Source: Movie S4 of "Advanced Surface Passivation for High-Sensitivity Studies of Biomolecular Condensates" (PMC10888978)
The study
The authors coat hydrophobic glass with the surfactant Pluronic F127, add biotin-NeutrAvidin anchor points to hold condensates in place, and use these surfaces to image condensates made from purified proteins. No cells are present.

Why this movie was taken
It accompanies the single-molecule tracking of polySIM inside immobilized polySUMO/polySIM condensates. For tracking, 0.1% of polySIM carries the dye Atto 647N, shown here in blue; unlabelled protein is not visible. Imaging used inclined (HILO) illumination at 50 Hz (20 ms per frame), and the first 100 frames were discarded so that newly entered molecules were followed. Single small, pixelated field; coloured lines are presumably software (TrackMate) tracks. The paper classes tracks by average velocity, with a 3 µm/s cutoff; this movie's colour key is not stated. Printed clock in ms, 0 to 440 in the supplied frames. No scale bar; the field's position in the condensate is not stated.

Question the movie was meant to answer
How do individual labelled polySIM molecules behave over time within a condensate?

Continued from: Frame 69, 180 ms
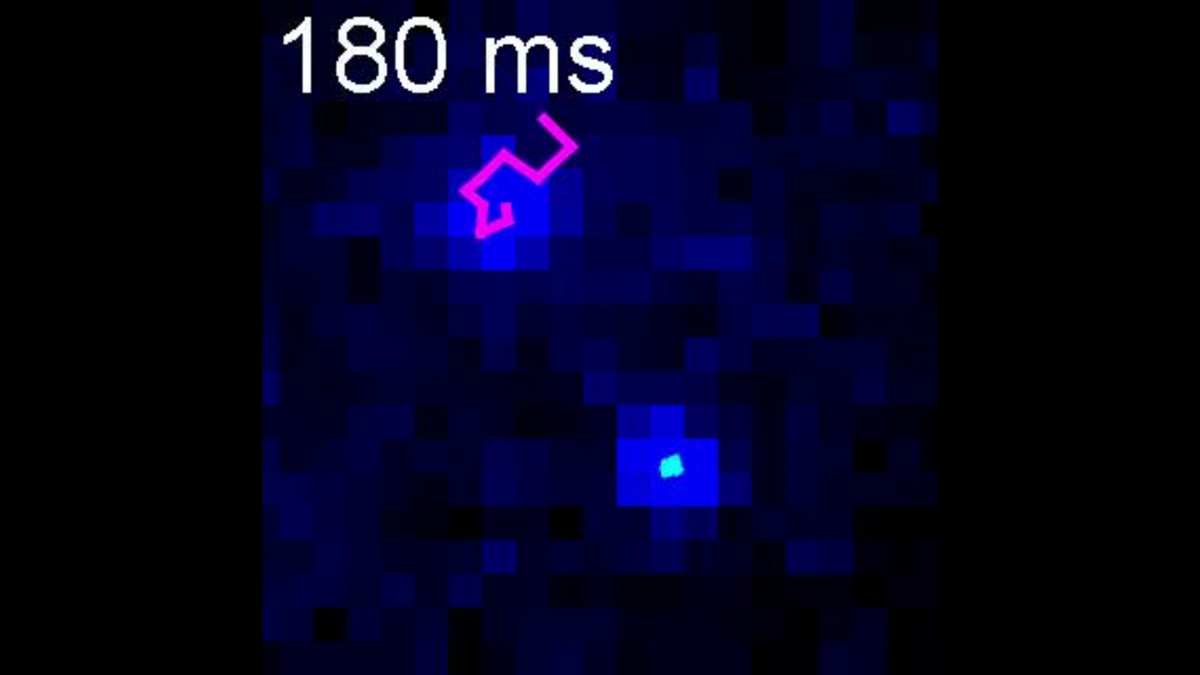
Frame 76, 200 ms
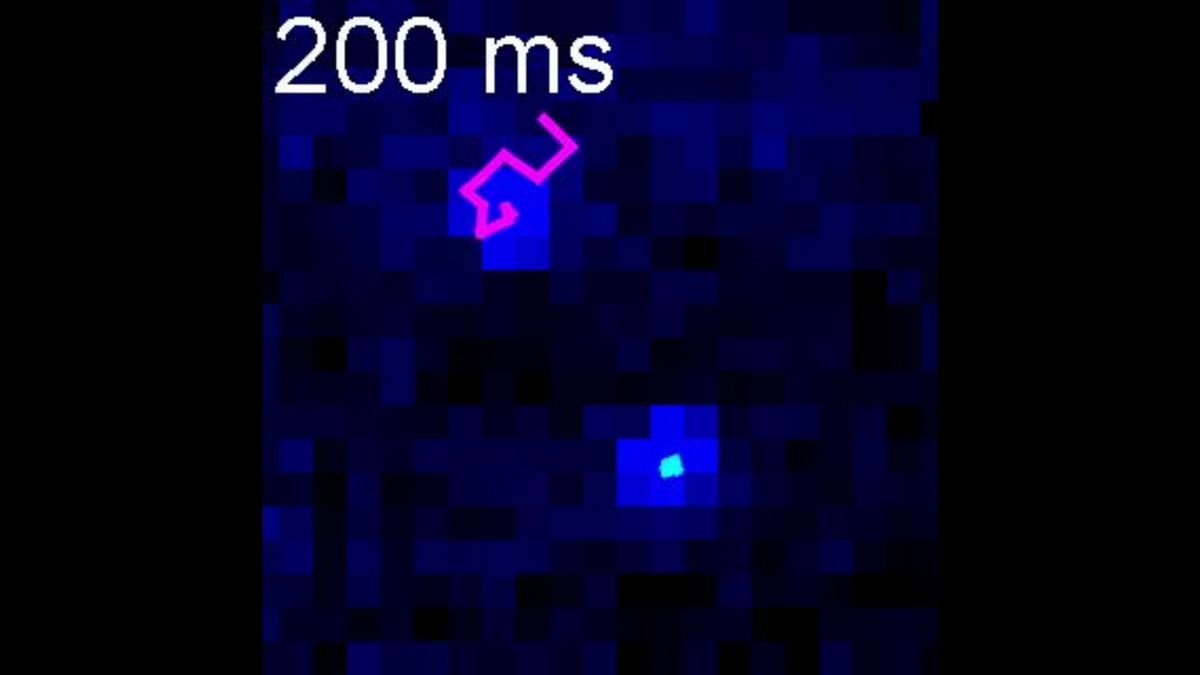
The mobile polySIM chain has come nearly to rest, and partial capture by the network is now better supported. Its tenth step is only about 0.4 pixel and doubles back, so its positions at 160, 180 and 200 ms all lie within about half a pixel, the same scatter as the still chain. At its early step sizes, free diffusion would give two steps this short in a row only about once in sixty, though choosing the pair afterwards makes that less striking.

More of its SIMs have probably engaged SUMO together, or it has entered a tighter pocket of mesh; motion in depth would not show. The dim halo seen at 180 ms has gone, leaving a compact signal, so any defocus was brief. Some 40 ms of stillness is too short to show a stable switch, since the chain resumed moving after its slowdown at 100 ms.

The still chain remains in place at 200 ms.

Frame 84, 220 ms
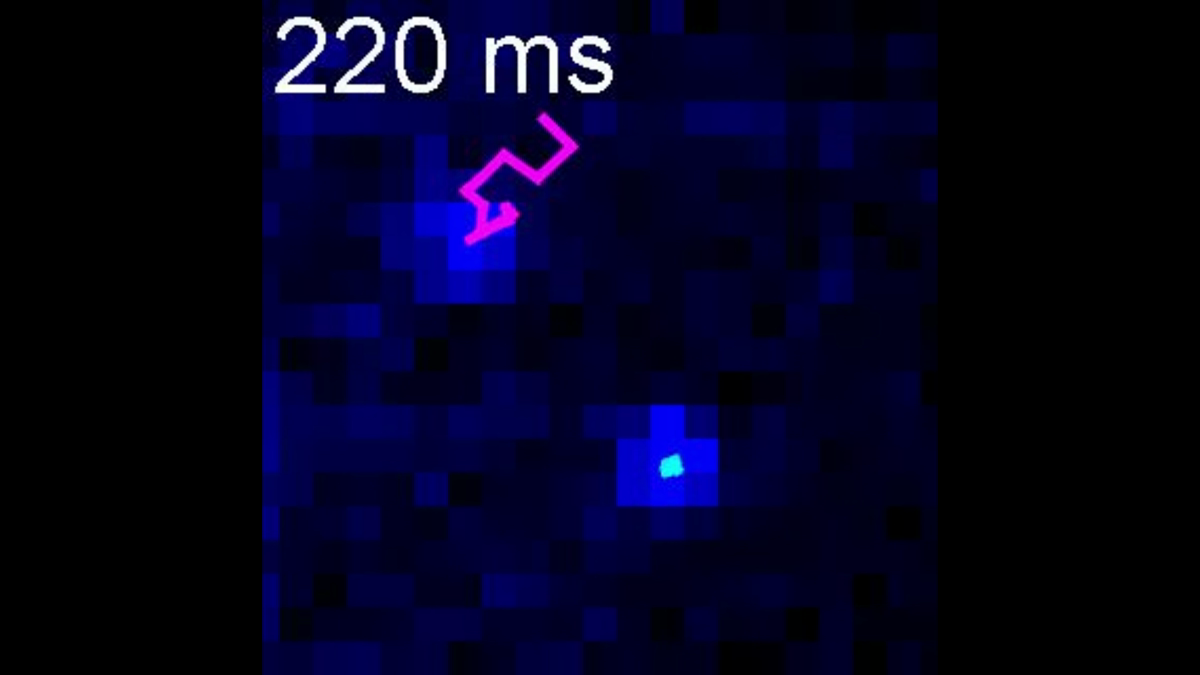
The mobile polySIM chain has broken out of its pause and is moving through the network again. Its eleventh step, about 1.6 pixels, is the longest so far. It carries the chain back past its 140 ms position to about 4.3 pixels from its start, slightly its farthest yet. The bright core moves with the track and the signal turns broad and uneven, as expected if the chain travelled during the exposure, although defocus could add to this.

The near-rest I read as partial capture at 200 ms therefore lasted only about 40 ms, and if it was capture at all, it was brief. Perhaps enough SUMO-SIM contacts released together to free the chain, or a pocket of mesh opened; chance short steps in ordinary diffusion still explain the pause. Retracing a recent route is also common in random motion and need not indicate a channel.

The still chain remains within about half a pixel after 220 ms.

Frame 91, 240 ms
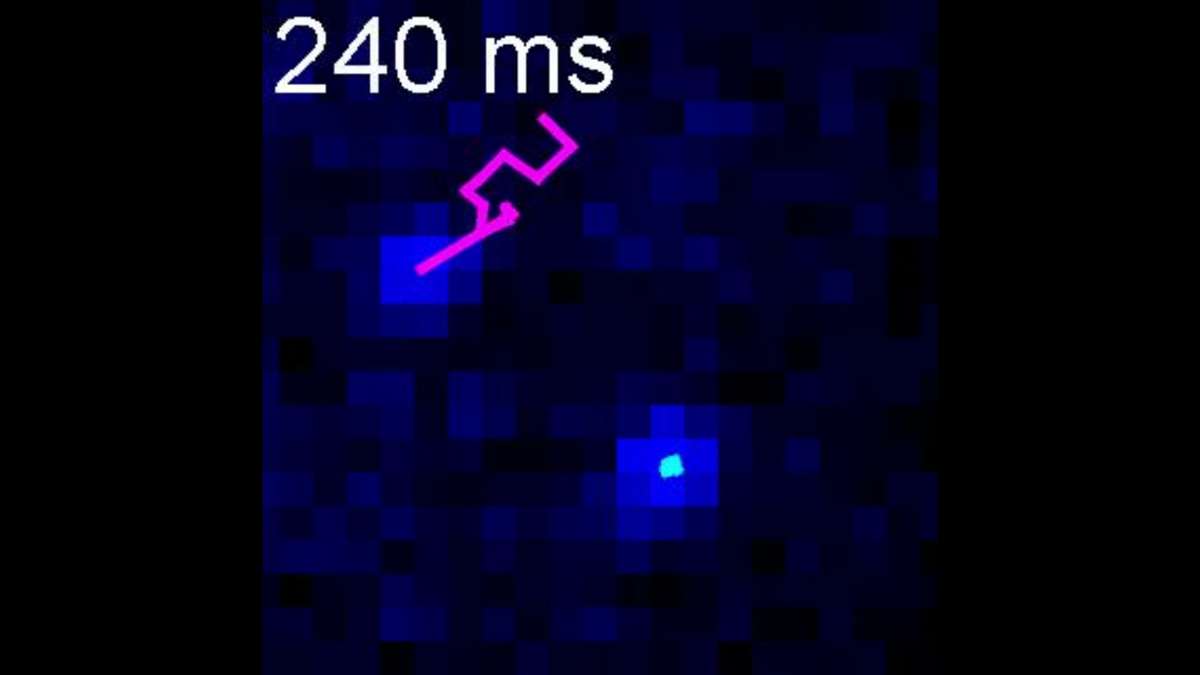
The mobile polySIM chain is still travelling through the network, making a second long step of about 1.7 pixels in almost the same direction as the last. It now lies nearly six pixels from its start, by far its farthest, so any cage must be at least that wide and the 160-200 ms pause was temporary. Loss of several SUMO-SIM contacts may have left it loosely held for both steps. Two aligned steps do not establish directed transport. The net distance is above the roughly four pixels typical of random steps of these lengths, but chance would reach it about one time in eleven.

The chain's signal has tightened into a compact core despite this long step. It may have moved early in the exposure and then lingered, or returned to focus, so compactness alone is a poor guide to mobility.

The still chain stays within its half-pixel scatter. That excludes whole-condensate drift unless this chain is fixed to the glass, and companion recordings show the condensate keeping its outline, so drift is an unlikely cause.

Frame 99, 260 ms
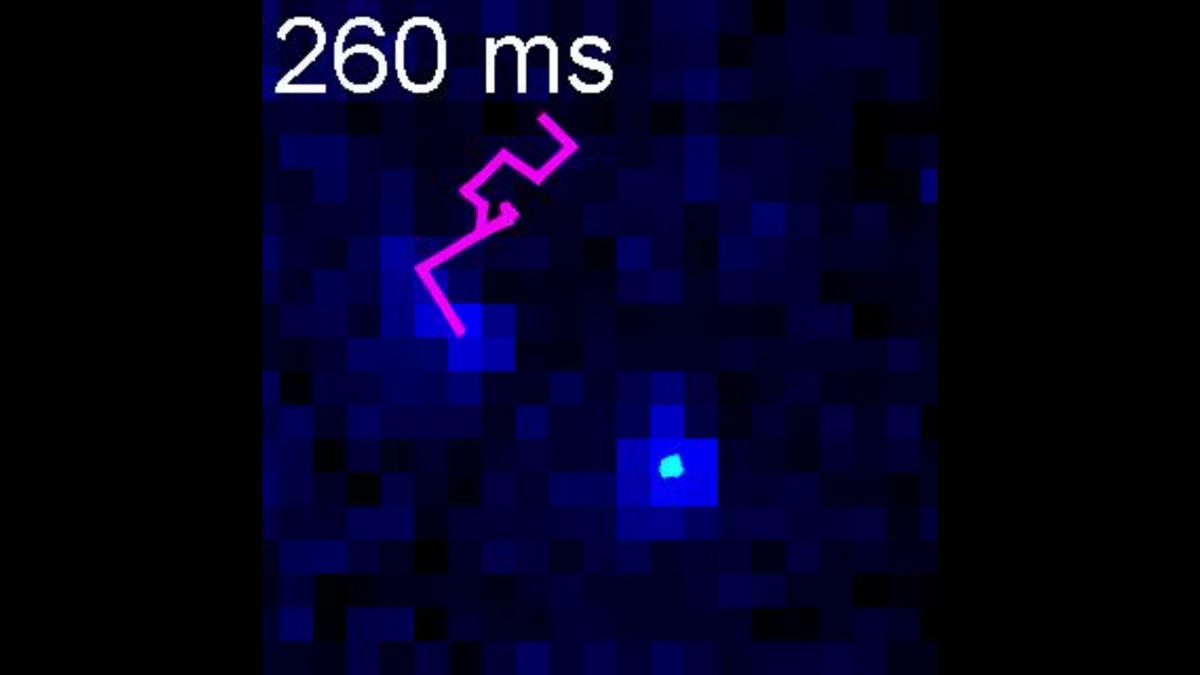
The mobile polySIM chain is now moving through the network faster than at any earlier point, with a thirteenth step of about 2.2 pixels. It turns by roughly a right angle, as thermal diffusion would produce, so the aligned pair at 240 ms no longer hints at directed transport. The chain lies nearly seven pixels from its start, its farthest yet. Its signal is fainter and stretched along the step, with a weak trail toward its last position, which fits travel during the exposure.

The mean squared step over these last three intervals is more than six times that of the six steps before the 200 ms mark. I chose the phases afterwards, however, and a chain with one steady diffusion rate would show a three-step run this fast somewhere in its path so far about one time in ten. The chain may have switched from more to fewer engaged SIMs, or moved from tighter into looser mesh; motion in depth also remains unseen.

The still chain stays within half a pixel, so no general loosening of the network is evident.

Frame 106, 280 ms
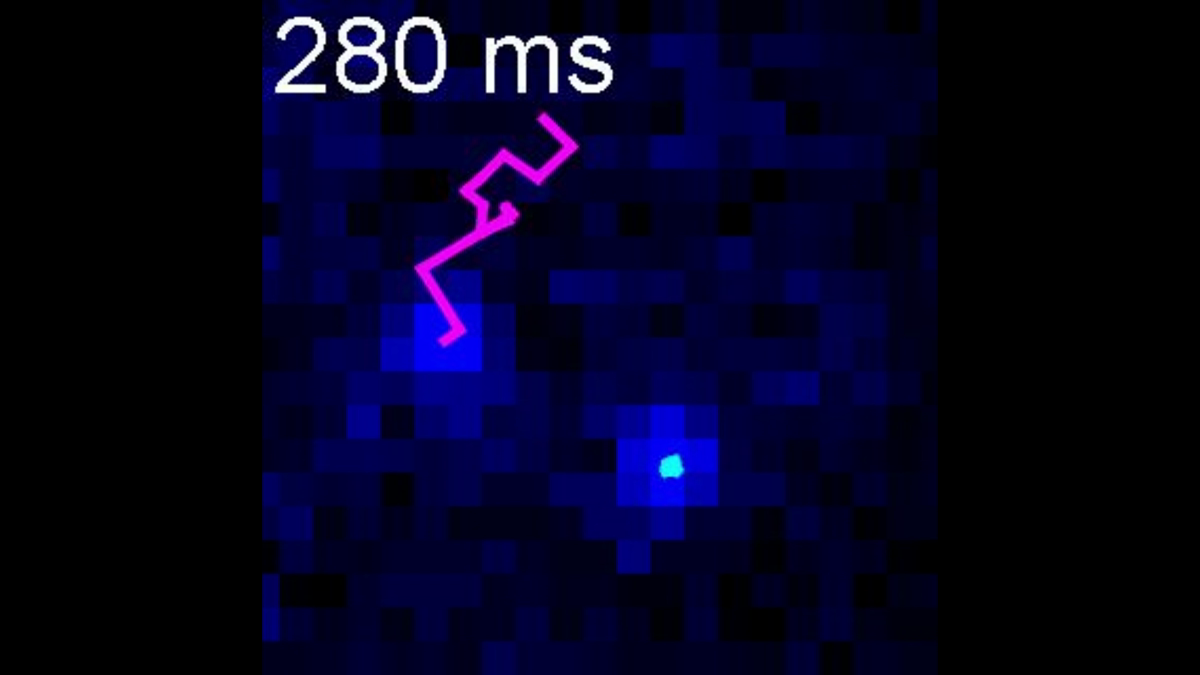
The mobile polySIM chain has slowed abruptly, ending its three-step run through the network. Its fourteenth step is only about 0.6 pixel, barely above the still chain's scatter, after 2.3 pixels in the previous interval. The signal has also gathered from a faint, stretched patch into a bright, compact block, as expected if the chain lingered during this exposure, although a return to focus could contribute.

Several SIMs have probably engaged SUMO again, or the chain has met tighter mesh, giving alternating looser and tighter phases. One short step is weak evidence of capture: free diffusion at the rate of the fast run would produce one this short about one time in ten, and both earlier slowdowns ended within tens of milliseconds. The step turns by about a right angle and leaves the chain about 7.4 pixels from its start, its farthest yet, so it has paused without returning.

The still chain stays within about half a pixel.

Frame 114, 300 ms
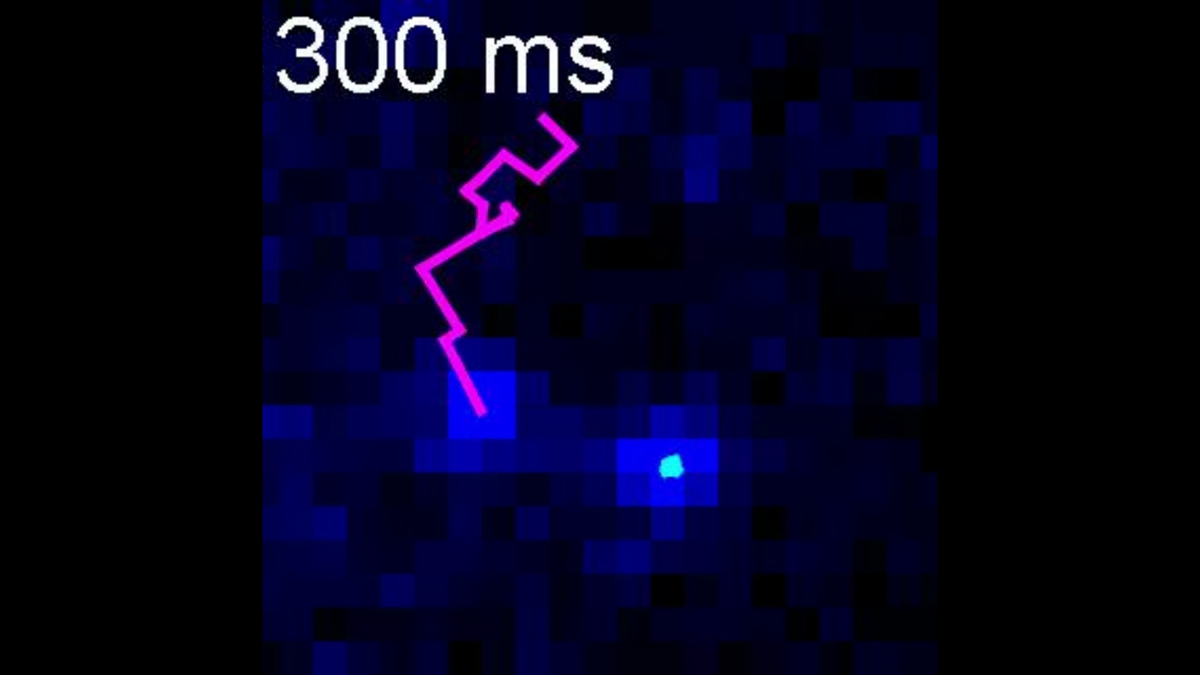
The mobile polySIM chain is travelling through the network again, and its fifteenth step, about 2.4 pixels, is its longest yet. The slowdown I said ended its run at 280 ms is better read as a single short step within a fast phase. The last five intervals have more than three times the mean squared step of the first ten, so the chain may be engaging fewer SIMs or crossing looser mesh. I chose these phases afterwards, and one steady diffusion rate would show a five-step run this fast about one time in eighteen.

The step runs nearly parallel to the long one at 260 ms, taking the chain about nine pixels from its start. Randomly directed steps of these lengths would reach that far only about one time in twenty-eight, so chance is possible but not comfortable. Local flow is possible if the still chain is surface-bound. The mobile signal is compact despite this step, so the chain may have lingered late in the exposure.

The still chain, now about six pixels away, remains in place; nothing shows the two interacting.

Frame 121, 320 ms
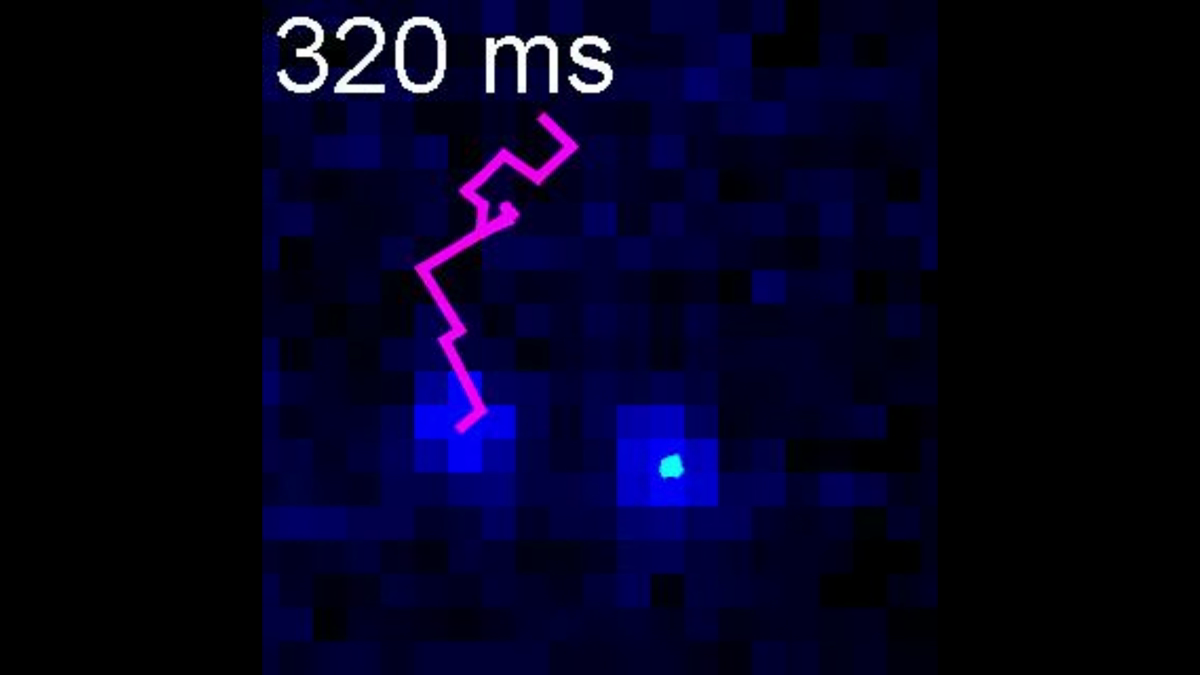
The mobile polySIM chain has made another short step through the network, about 0.9 pixel, after its longest at 300 ms. The signal moves with the track and forms a compact, nearly symmetrical cross, as expected if the chain travelled little during this exposure. More SIMs may have engaged SUMO for a moment, but free diffusion at the rate of the last five steps would give one this short about one time in five, so the faster phase need not have ended.

The chain turns by roughly a right angle, so it does not continue the line of its two longest steps, which weakens the case for steady local flow without excluding it. It now lies about 9.6 pixels from its start, slightly its farthest yet, and a little farther from the still chain.

The still chain's light redistributes slightly among neighbouring pixels, but its track stays within half a pixel after 320 ms, so its restraint persists.

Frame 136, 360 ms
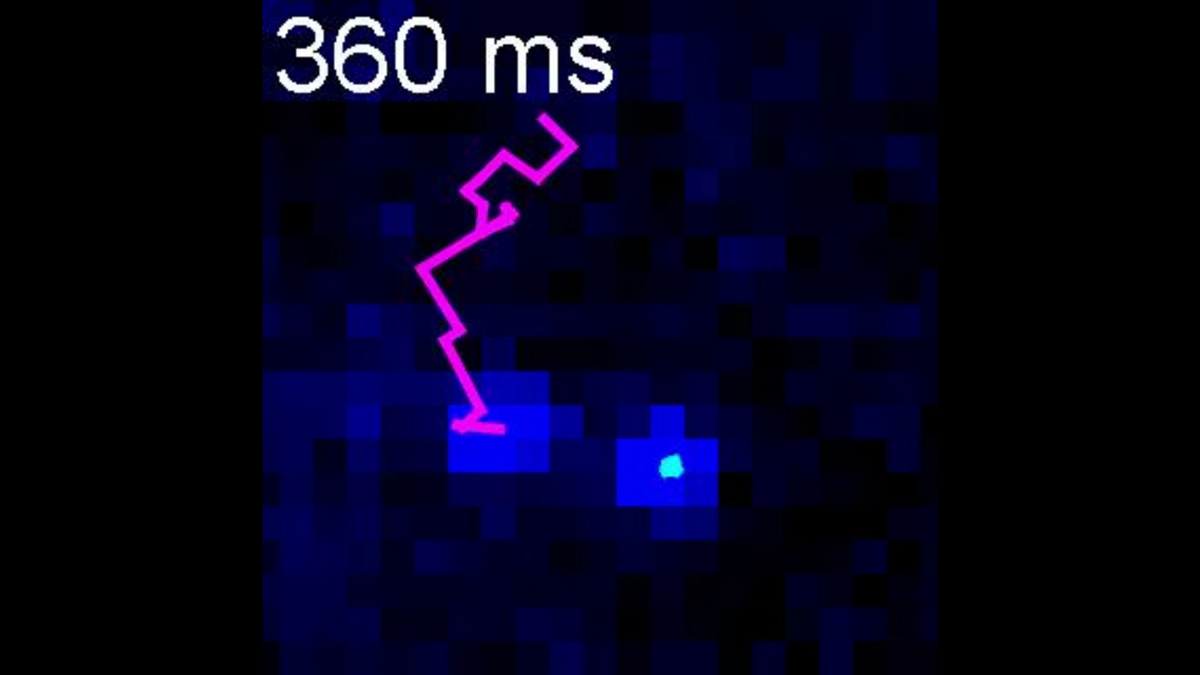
The mobile polySIM chain came almost to rest in the network and then moved off again. Its seventeenth step, reaching 340 ms, is only about 0.2 pixel, its shortest yet and within likely localization error. The eighteenth, about 1.5 pixels, nearly reverses direction, and the bright signal shifts with it.

The pause may mean that several SIMs engaged SUMO together, or that a tight pocket held the chain until contacts released. At the rate of the 200-300 ms run, free diffusion would give a step this short only about one time in fifty, but the following step is typical of that run. Any capture was therefore brief, and chance remains possible among eighteen steps.

The chain has gained no net distance since 320 ms, lying about 9.4 pixels from its start, which further weakens steady local flow. It is now about five pixels from the still chain, which stays within half a pixel, and nothing shows them interacting.

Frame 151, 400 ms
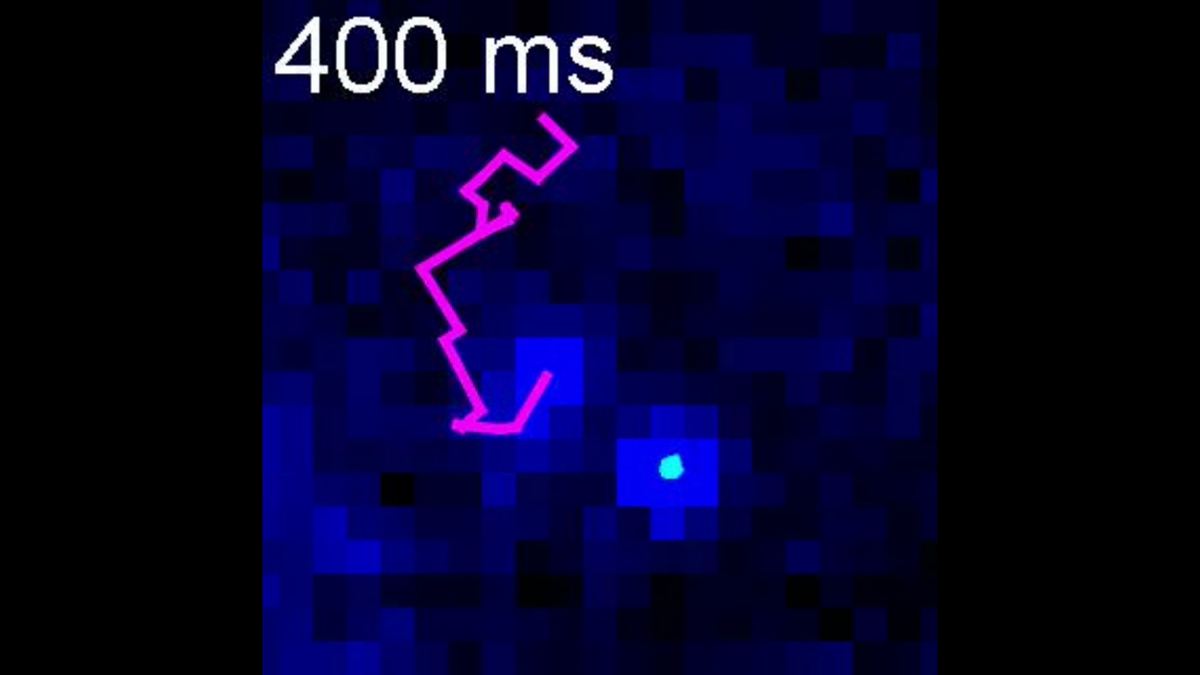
The mobile polySIM chain slowed, then turned back through the network toward where it began. Its nineteenth step, reaching 380 ms, is only about half a pixel, while the twentieth is about 1.8 pixels and leaves a weak tail of signal toward its previous position, as expected if it travelled during the exposure. The chain is now about 7.7 pixels from its start, down from 9.3; randomly directed steps of these lengths would reach that far about one time in seven, so steady flow is no longer needed to explain its path.

The five steps since 300 ms have only about 40% of the mean squared length of the preceding five and lie much closer to the first ten, so the fast phase may have ended near 300 ms. More SIMs may be engaged with SUMO, or the mesh may be tighter, though chance remains possible.

The still chain, now about 4.6 pixels away, has stayed within half a pixel for 400 ms, so its neighbour's approach has not visibly affected it.

